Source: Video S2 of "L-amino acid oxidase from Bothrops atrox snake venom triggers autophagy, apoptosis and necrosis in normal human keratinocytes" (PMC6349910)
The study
The authors purify L-amino acid oxidase (LAAO), an enzyme that oxidises L-amino acids and releases hydrogen peroxide and ammonia, from the venom of the lancehead Bothrops atrox. They add it to cultured normal human keratinocytes, the main cell type of the epidermis, and examine how the cells respond over time.

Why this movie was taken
It is the treated half of a pair; a separate video shows non-treated control cells. Keratinocytes (neonatal foreskin strain or commercial primary cells; which one is not stated for this movie) received LAAO at 2EC50, about 10.2 µg/mL. Single panel, widefield phase contrast, 40X objective, no fluorescent marker; grey levels reflect optical differences only. The methods state one image every 5 min for 6 h. No clock is printed, and the file has more distinct frames than that interval predicts, so time per frame is uncertain. Scale bar 50 µm.

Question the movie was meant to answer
Does the appearance of keratinocytes change during six hours with LAAO, and if so, how, where and when?

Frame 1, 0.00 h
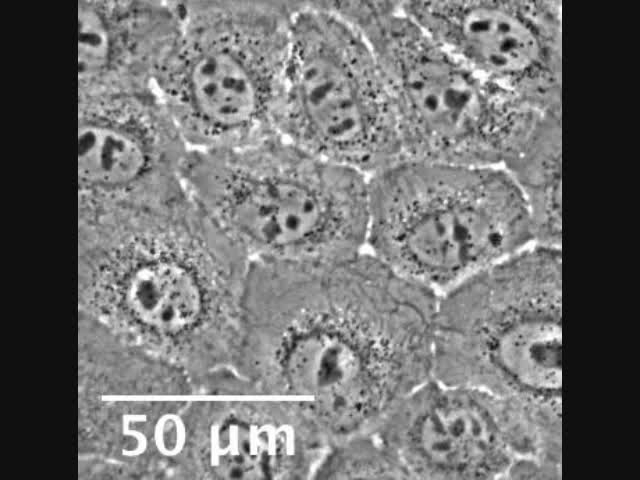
These are human keratinocytes in a nearly confluent sheet, still spread and apparently intact as the record begins. Each cell flattens its thin, nearly smooth outer cytoplasm against the dish and meets its neighbours along polygonal borders. Bright, discontinuous seams there probably mark raised edges or narrow clefts between cells. The oval nuclei have crisp outlines and hold several dense nucleoli, as expected of cells busy making ribosomes. Small dark granules crowd around the nuclei; they are probably lysosomes, lipid droplets and other vesicles, but phase contrast alone cannot identify them.

Keratinocytes normally grip the substrate through integrins and one another through cadherin junctions and desmosomes, with actin and keratin carrying the tension. LAAO challenges this arrangement by oxidising L-amino acids, probably those in the medium, so that hydrogen peroxide accumulates around the cells. Peroxide enters cells readily, partly through aquaporins, and catalase, peroxiredoxins and glutathione must clear it. If supply outruns removal, mitochondria, membranes, DNA and the cytoskeleton can be damaged; ammonia and amino acid depletion could add stress.

No cell here is rounded, blebbing or shrunken, and no nucleus is condensed, so this is a useful baseline. Granule density and nuclear contrast already vary between cells, and such differences cannot yet be attributed to the enzyme.

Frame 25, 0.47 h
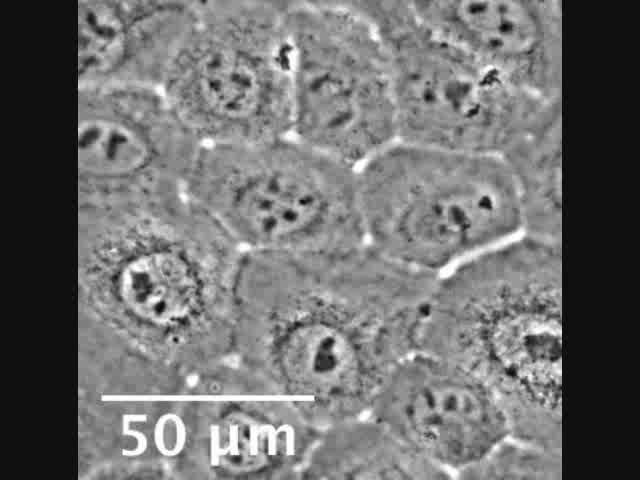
The sheet is still cohesive about half an hour into the record, but its borders are starting to reorganise. The ragged seams between cells become smoother and straighter, with bright points where several cells meet. The border between the polygonal cell and its large neighbour thickens into a continuous band, which probably means the cell edges there are rising or a fluid-filled cleft is widening. Mild actomyosin contraction, perhaps driven by peroxide, could do this, but so could ordinary remodelling: untreated keratinocytes in the companion control movie form the same smooth, bright borders with beaded corners.

Dark material gathers into compact clumps at a few borders in the upper cells, and a dense body appears at the edge of the large lower cell. These may be clustered vesicles or debris; phase contrast cannot say. Many granules, nuclear outlines and fine cytoplasmic fibres fade together, flickering back once, so focus drift explains much of this rather than organelle loss. Nucleoli persist, and no cell has rounded, blebbed or detached: frank death has not begun.

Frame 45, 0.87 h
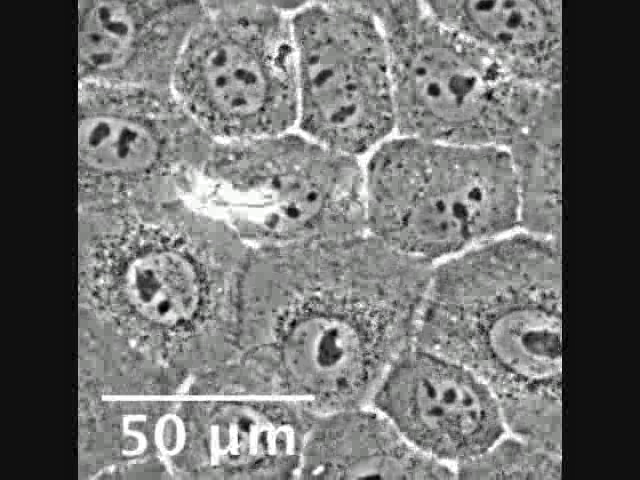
The keratinocytes still hold together as a living sheet, but more of their edges are now separated by continuous bright lines. The upper cells become almost fully outlined, and a beaded border appears between the large lower cell and its right-hand neighbour. The edges are probably rising or pulling slightly apart as cortical actomyosin tension grows; early peroxide stress could do this, but so could ordinary remodelling. The thick band beside the polygonal cell has narrowed, so its earlier width was partly focus rather than a steadily widening cleft.

Granules and nuclear outlines return together, confirming that the organelles were never lost, while the dark body beside the large lower cell is gone and was probably debris.

At the end, streaked, very bright material abruptly covers the left part of the central cell and its nucleus. A local retraction or ruffle is possible, but loose cell material drifting over it fits the sudden onset equally well. The uncovered nucleoli stay in place, and neighbouring cells neither shrink nor bleb, so this is not yet evidence of death.

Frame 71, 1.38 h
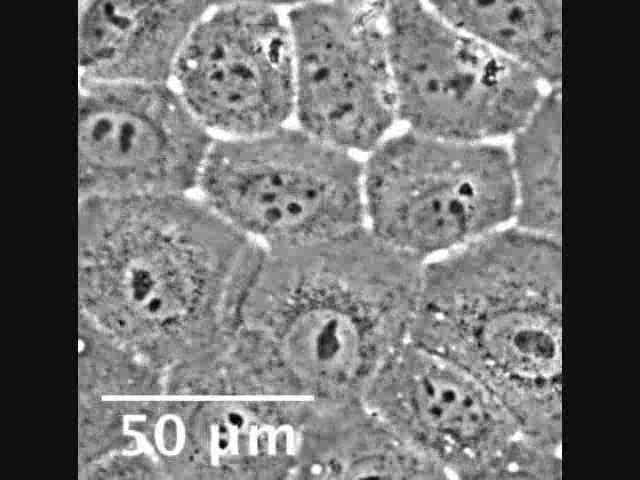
The keratinocytes are still attached, but bright gaps along the upper and central borders are growing, first where three cells meet. Those corners swell into bright wedges, and the straight borders between them become beaded. Probably each cell's cortex is pulling on its edges, opening small clefts at the corners while desmosomes or membrane bridges still hold them at intervals. Rising peroxide could drive this, but untreated keratinocytes in the companion movie carry bright borders and corner beads of comparable total extent, so this change alone does not report enzyme damage. The lower cells differ: late in the interval the left cell and the large lower cell develop a parallel-edged band at their border, perhaps overlapping or folded margins, while the lower-right polygonal cell loses much of its bright outline and gathers small bright droplets, possibly vesicles or tiny blebs.

Nuclear rims and granules soften in several cells, but focus may contribute. Nucleoli persist and no nucleus condenses. The streaked material on the central cell soon vanished, leaving the cell intact, so it was drifting debris rather than retraction.

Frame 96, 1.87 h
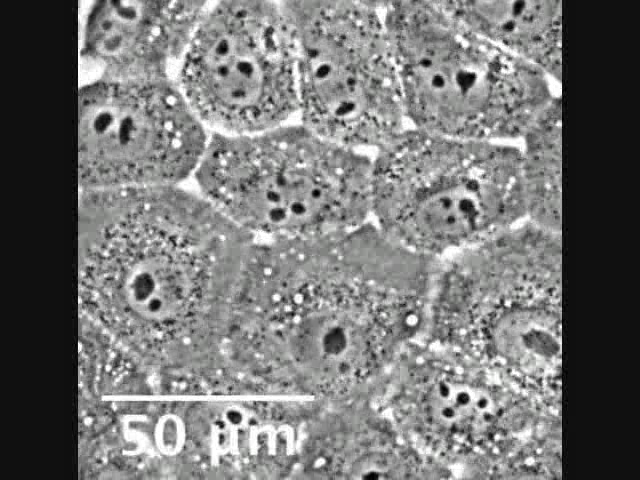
The keratinocytes now fill with granules and round bright droplets, while their inner traffic begins to slow. The droplets appear abruptly about ten minutes into the interval in nearly every cell. Sharper focus may explain the suddenness, but they persist and some grow, notably one beside the border between the large lower cell and its right-hand neighbour. They are probably fluid-filled vacuoles or swollen endosomes and lysosomes. Ammonia can swell acidic compartments, while peroxide or amino acid loss can induce autophagy; lipid droplets remain possible.

Granules start to hold their places from one five-minute image to the next, earliest in the upper right cell, then in the left-hand cells. In the untreated companion movie granules keep rearranging, so this slowing is a more telling response than the border changes. Loss of ATP for motor proteins or damage to their tracks could cause it; neither is reported here.

Many straight borders among the upper and central cells thin and dim, while wedge-shaped clefts persist at their corners. The large lower cell's right border instead broadens, with a transient folded fringe on the neighbour's side.

The large lower cell's nuclear rim fades and its nucleolus becomes more compact, possibly early nucleolar stress, though focus contributes. No cell rounds up or detaches.

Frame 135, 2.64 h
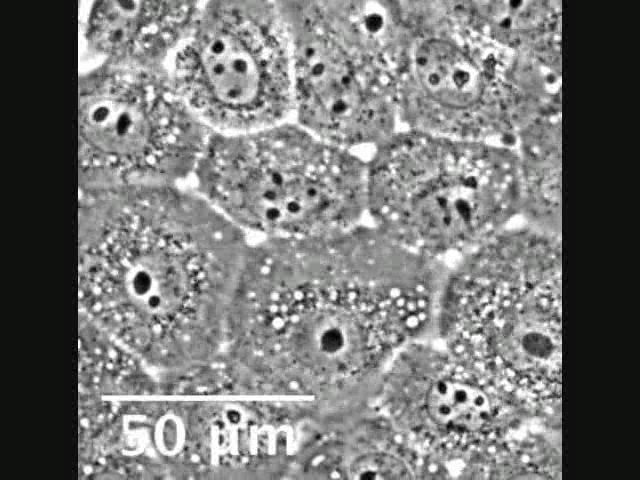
The keratinocytes' organelles now stop moving, the clearest sign yet that the cytoplasm is failing. Between about 2.0 and 2.4 h granules and vacuoles in most cells become fixed in place from one image to the next, and neighbouring cells almost cease to shift past one another. In the untreated companion movie granules and cells keep moving for all six hours. Peroxide readily inactivates the glycolytic enzyme GAPDH in other work (PMC11668361), so failing energy supply is a plausible cause, as is cytoskeletal damage. The large lower cell's right neighbour is the exception: its granules still rearrange.

Bright vacuoles meanwhile accumulate, most clearly in the large lower cell, where two small groups beside the nucleus grow by stepwise additions into an arc. The rise is mainly in number, since the largest droplet swells and then looks smaller again. Swollen endosomes, lysosomes or autophagic vacuoles fit, though lipid droplets are not excluded.

The large lower cell's angular nucleolus becomes round and smooth; elsewhere nucleoli round up as ribosomal RNA synthesis falls (PMC13743745). Late, the upper right cell's triangular nucleolus does not round but pales from its centre as its nuclear rim becomes visible, and one nucleolus in the left-edge cell also pales: the first nuclear damage. Corner clefts round into beads, and no cell has detached.

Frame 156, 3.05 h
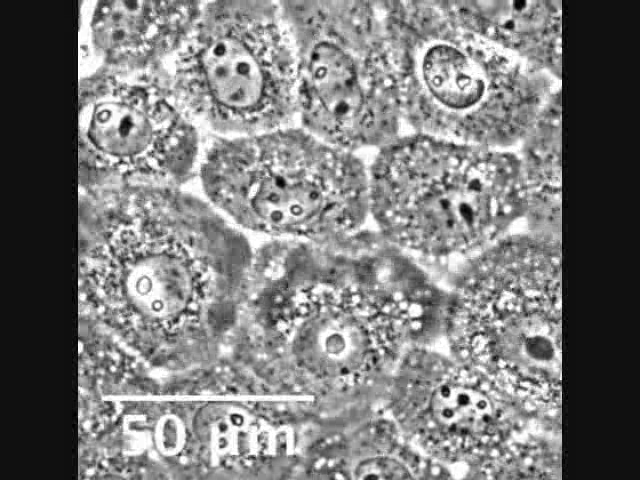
The keratinocytes, most with organelles already at a standstill, now show overt nuclear injury, cell by cell. The upper right cell leads, as it did in slowing down: its nucleoli turn from solid to hollow-looking rings, then its nuclear rim darkens into a sharp, uneven outline, perhaps chromatin gathering at the envelope. One nucleolus of the left-edge cell becomes a ring while its partner stays solid; in the lower left cell the smaller nucleolus changes before the larger one, the large lower cell's changes last, and some neighbours keep solid nucleoli. That staggered order argues against focus drift alone and strengthens the case for nucleolar stress. Nucleolar material may be dispersing or the surrounding nucleoplasm changing density; because thick cells can invert phase contrast, the hollow centres need not be empty.

Late in the interval, the cells' flat margins also darken in patches, probably from local thickening or swelling. The lower left cell's edge rounds up, the large lower cell's margin becomes patchy beyond its vacuole arc, and clefts around the central cell widen and join. Contraction or weakening adhesions could explain this, but the cells remain attached, without clear blebbing.

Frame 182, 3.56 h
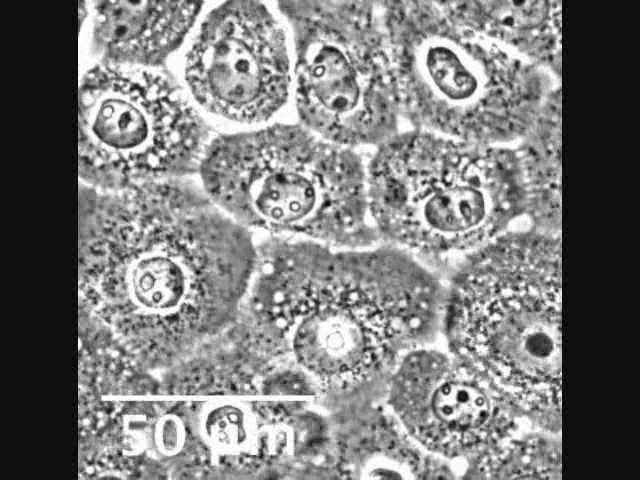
Nuclear collapse now spreads through the sheet, and several keratinocytes are probably dying. The upper right nucleus, first to change, shrinks into a narrow, dense oval. The lower left cell's nucleus rounds up and contracts about halfway through, gaining a sharp rim; the left-edge and right central nuclei also condense, and the bottom one follows late. This fits pyknosis: chromatin compacts and the nucleus loses water. The surrounding bright rings are partly phase halos. The large lower cell and its right neighbour lag, so susceptibility differs between cells.

The lower left cell's granules scatter outward as its cytoplasm becomes evenly grey, perhaps because cytoskeletal anchoring fails. As the bottom cell's nucleus collapses, a smooth dark bulge about 7 µm wide appears beside it within one image interval and is already paler by the end; it is probably a short-lived bleb.

The upper cell beside the central cell rounds up and withdraws its edge by about 2–3 µm, opening a cleft that its thick phase halo exaggerates. Fine strands spanning other borders are probably retraction fibres or desmosome-anchored bridges. No nucleus fragments, so oxidative necrosis seems likelier than classical apoptosis, but membrane integrity is untested.

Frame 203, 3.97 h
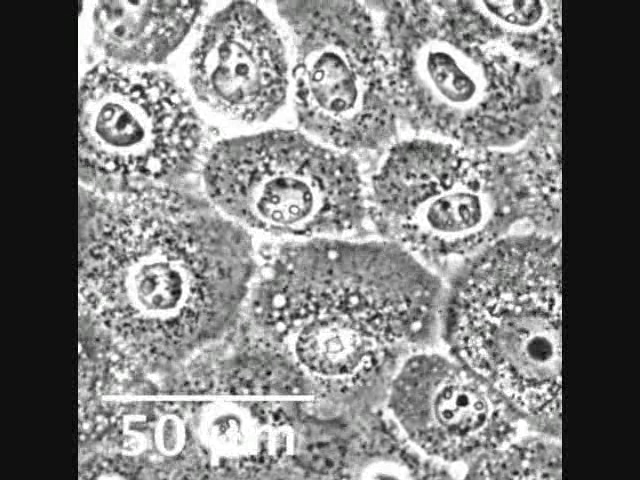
Nuclear collapse reaches more keratinocytes, each on its own schedule, and some cells change abruptly. The right central cell goes first: its nucleus blurs briefly, then sharpens into a smaller, haloed oval within minutes, while its upper margin draws into a rounded edge and its dark granules spread through greyer cytoplasm. This sequence suggests the cell loses volume control and cytoskeletal anchoring together, probably as oxidation depletes ATP or damages membranes. The central nucleus gains a complete halo as it rounds up, the left-edge one narrows, and the nucleus at the upper right edge condenses only late. The thick upper cell's nucleus dents inward beside a bright crescent, but has not yet collapsed.

The large lower cell is now joining them. Its nuclear outline contracts and brightens while its hollow nucleolus turns angular, yet its vacuole arc stays put, so vacuolation evidently came well before nuclear collapse. Its right neighbour keeps a solid nucleolus, and its granules still shift between images when those of the other cells are nearly fixed; stronger antioxidant defence is one possible reason.

A small round bulge, possibly an isolated bleb, appears beside the upper cleft. No nucleus fragments and the cells stay attached, so necrosis-like injury remains likelier than classical apoptosis.

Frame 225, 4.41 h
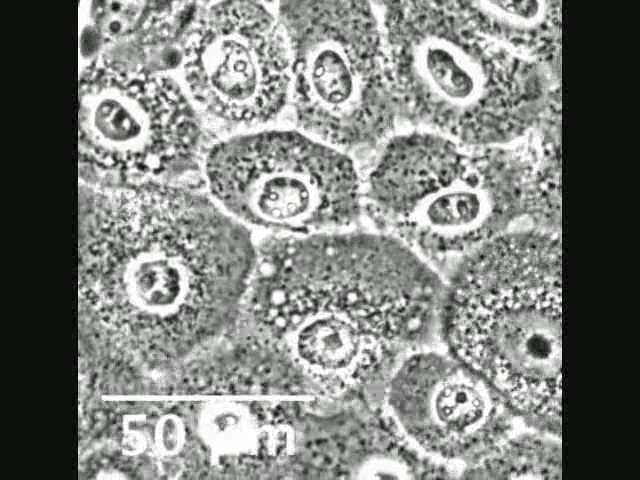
Another keratinocyte now collapses, and it is the upper cell that had stood apart as thick and bright-rimmed. Its broad bright surround holds for roughly the first half of the interval, then fades within minutes as its granules stand out, its dark-rimmed nucleoli become bright-centred rings and its nucleus contracts inside a halo. The cell probably loses height and optical density as its membrane leaks, although no dye tests this. Its edge does not spread back, so the gap beside the central cell remains after the glare fades.

Smooth, pale bulges appear at several cell corners, notably beside the central cell, and dark rounded bodies appear and enlarge at the edge of the top-left cell. These are probably blebs, where membrane lifts off a weakened cortex and fills with fluid, although drifting debris could explain the dark ones. Large, clear, persistent blebs favour necrosis-like death.

The large lower cell's nucleus contracts and rounds up further and the lower-right polygonal cell's gains a halo, while the right neighbour still keeps its solid nucleolus.

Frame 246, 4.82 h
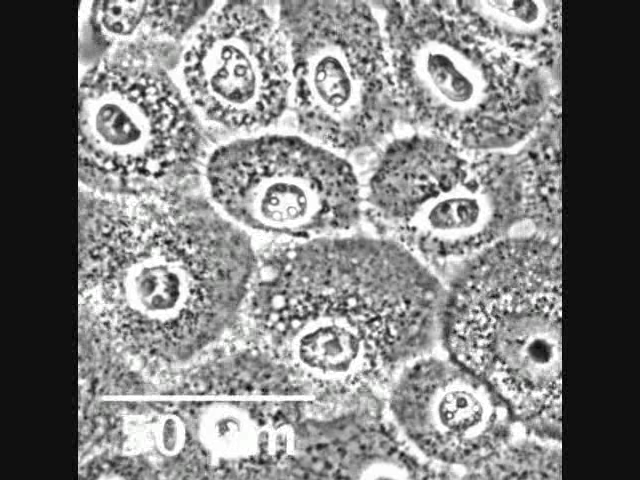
The slow phase of death now dominates: most keratinocytes keep condensed, haloed nuclei, which suggests that each cell collapses quickly and then only tightens slowly. The upper right nucleus, for example, loses less than a micron of its roughly 10 µm equivalent diameter. The top-left cell is the clear exception. A sharp rim and halo form around its nucleus late in the interval; one nucleolus has become a dark-rimmed ring while the other is still solid. Meanwhile the dark rounded bodies at its edge turn pale, the one farther along its border first. That shared timing favours blebs of this cell over drifting debris. Their fading probably means they lost dense contents as the membrane began to leak, or ruptured, though no dye tests this.

The upper cell that collapsed last continues to compact, its nucleus darkening and sharpening, and the lower-right polygonal cell's nucleus shrinks slightly as its last solid nucleolus turns ring-like. The corner blebs and bridging strands persist, so dying cells remain anchored. The large lower cell's right neighbour still keeps a solid nucleolus and no nuclear halo, making it the most resistant cell in view.

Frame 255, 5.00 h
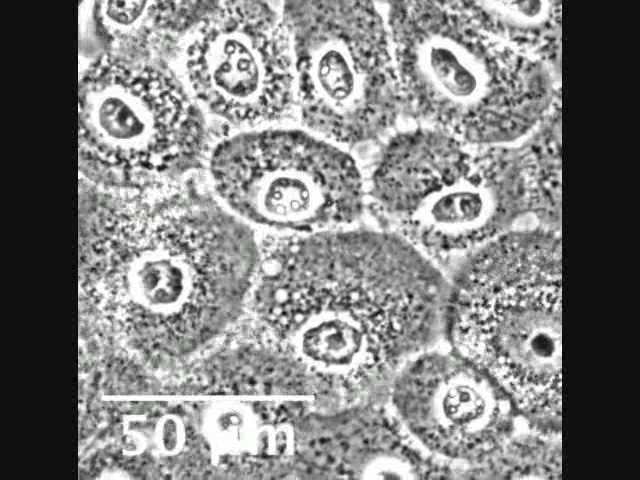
The dying sheet is mostly stable, and what activity remains is at the cell surfaces. The condensed nuclei keep their size, halos and ring-like inner bodies while the whole field shifts slightly, so the collapsed cells are probably past active volume control and not progressing toward fragmentation.

Around the left end of the central cell, pale rounded bulges appear within about six minutes and are still there at the end, though their outlines change. They may be fresh blebs, where membrane lifts off a weakened cortex, but fluid pockets or loose membrane between separating edges fit their changing shape equally well. Nearby strands still tie the cells together. The bright wedge where the central, left and large lower cells meet narrows instead, so these corner swellings can also subside, although focus may contribute.

The large lower cell's vacuoles persist beside its condensed nucleus. Its right neighbour still shows a compact, solid nucleolus and no nuclear halo; that is continued resistance to nuclear collapse, not proof of health.

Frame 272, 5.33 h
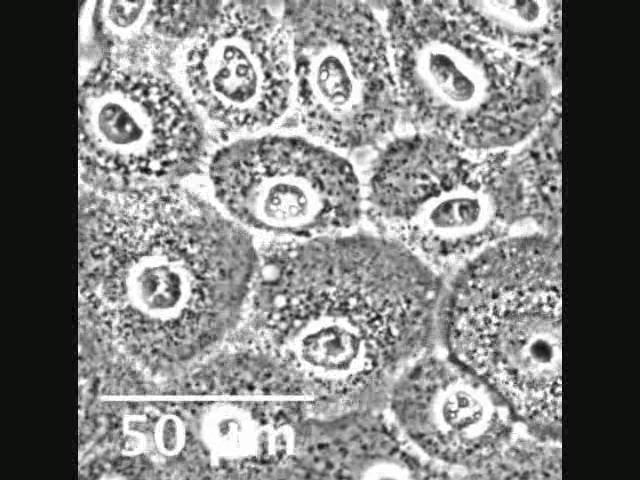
The collapsed keratinocytes are now almost static, and the remaining change is at their borders. Condensed nuclei keep their halos and ring-like inner bodies and shrink barely, if at all, and none fragments, which still fits necrosis-like death better than classical apoptosis.

The corner at the left end of the central cell is the most changeable place. Its pale bulge gives way to a dark-cored body, then a small rounded outline, and finally a bright wedge. Such rapid reshaping suggests loose membrane or a fluid pocket between separating edges rather than a stable bleb. A passing fragment could explain the dark core. Fluid movement alone could reshape these remnants without active contraction. Beaded bridges still join the central cell to its right neighbour, so the dying cells remain anchored.

The large lower cell's right neighbour keeps its solid nucleolus and no nuclear halo, but its granules now also become nearly fixed around the nucleus. The most resistant cell thus loses its internal movement about three hours after most others, while its nucleus still holds, the same order they followed.

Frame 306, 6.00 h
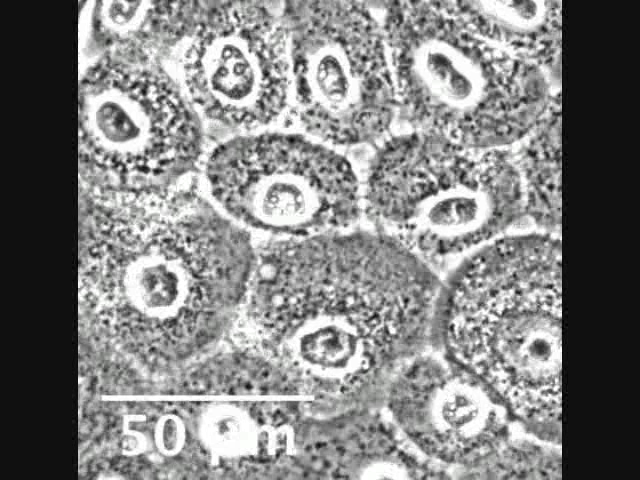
The sheet ends its record as anchored, collapsed cells: the condensed nuclei keep their halos, some tightening slightly further, and none fragments. Granules fade in most cells midway, leaving smooth cytoplasm, then return together at the end. A temporary focus shift explains this better than organelle loss and recovery. While it lasts, fine parallel strands stand out between the central cell and its upper-left neighbour, so dying cells still hold together through retraction fibres or junction-anchored bridges. Irregular dark clumps that change shape in the gaps are probably cell debris at another height, which strengthens the case that the dark core seen earlier at that corner was a fragment.

The large lower cell's right neighbour may finally be yielding. Its solid nucleolus looks slightly smaller and paler in the last image, within a clearer ring around the nuclear region. The other cells regain almost exactly the look they had before the focus shift, but this one does not, so refocusing is a poor explanation. Nucleolar change preceded nuclear collapse in other cells here, so this could be its onset, though a single image cannot establish it.

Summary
Keratinocytes form a sheet in which integrins grip the dish, junctions join neighbours, and antioxidant enzymes clear peroxide. LAAO probably overwhelms that clearance by producing peroxide outside the cells, with ammonia and amino acid loss adding stress. The cells start spread, with large pale nuclei and solid, often irregular nucleoli (0.00 h). Bright borders and corner clefts grow by 1.4 h, much as in untreated cells. From about 1.5 h droplets and vacuoles accumulate, and between 2.0 and 2.4 h granules in most cells stop moving. Nucleoli then turn ring-like (from about 2.6 h), and from about 3 h nuclei shrink into dense, haloed bodies, cell by cell. Most visible nuclei have collapsed by 4.4–4.8 h; short-lived dark bulges and pale corner swellings, probably blebs, accompany some collapses. Nuclei then tighten only slowly until 6.00 h. The dying cells stay anchored and no nucleus visibly fragments, so necrosis-like death is likelier here than classical apoptosis, although membrane integrity was not tested. A review reports autophagy, apoptosis and necrosis in normal human keratinocytes given this venom's LAAO (PMC7052187), so one mode need not fit every cell. The file holds 73 distinct images, as expected for one every 5 min over 6 h, so times are good to about one image.

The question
Yes, keratinocyte appearance changes strongly. Vacuoles gather around nuclei (1.87–2.64 h), organelle movement stops (by about 2.4 h), nucleoli become hollow-looking (2.6–3.1 h), and nuclei condense from about 3 h. At 3.56 h collapsed and uncollapsed nuclei coexist; by 4.82 h nearly all are small and haloed, and 6.00 h looks much the same. The lower left cell's nucleus shrinks from roughly 16 to 9 µm across, though halos limit precision. Only the large lower cell's right neighbour lacks clear collapse. The untreated companion movie supports attributing the arrest and nuclear changes to the treatment: over six hours its cells and granules keep moving, and the visible spread cells keep pale nuclei and solid, irregular nucleoli. It does not support this for the border changes, which it also shows, and one untreated cell became heavily vacuolated. One field per condition is compared, and no catalase or heat-inactivated enzyme control is shown.

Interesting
Organelle movement fails before nuclei collapse, and its order partly predicts theirs: the upper right cell slows first and its nucleus changes first, while the large lower cell's right neighbour stops only near 5.2 h, keeping a solid nucleolus until it looks paler at 6.00 h. ATP loss or cytoskeletal damage could arrest transport; in other cells energy stress halts mitochondria through AMPK even before ATP runs out (PMC12857616). The arrest is clear, its cause a guess; test with ATP and peroxide sensors, tubulin and actin labels, and catalase rescue.

Nucleoli become rounded or ring-like before the nucleus fully collapses in several cells, notably the large lower cell (rings by about 3.1 h, collapse after 4 h). This could mean ribosome production fails early, but inverted phase contrast could also make the rings. Moderately sure; test with fibrillarin or nucleophosmin imaging and nascent RNA labelling.

Vacuoles precede nuclear collapse in the large lower cell by two hours, yet the vacuolated untreated cell keeps a normal-looking nucleus, so vacuoles alone need not mean death. Ammonia, which helps swell late endosomes in other cells (PMC4482420), or autophagy could explain them. The order is fairly sure, identity unknown; test with LysoTracker, LC3 and lipid dyes, comparing peroxide alone, ammonia alone and LAAO plus catalase.

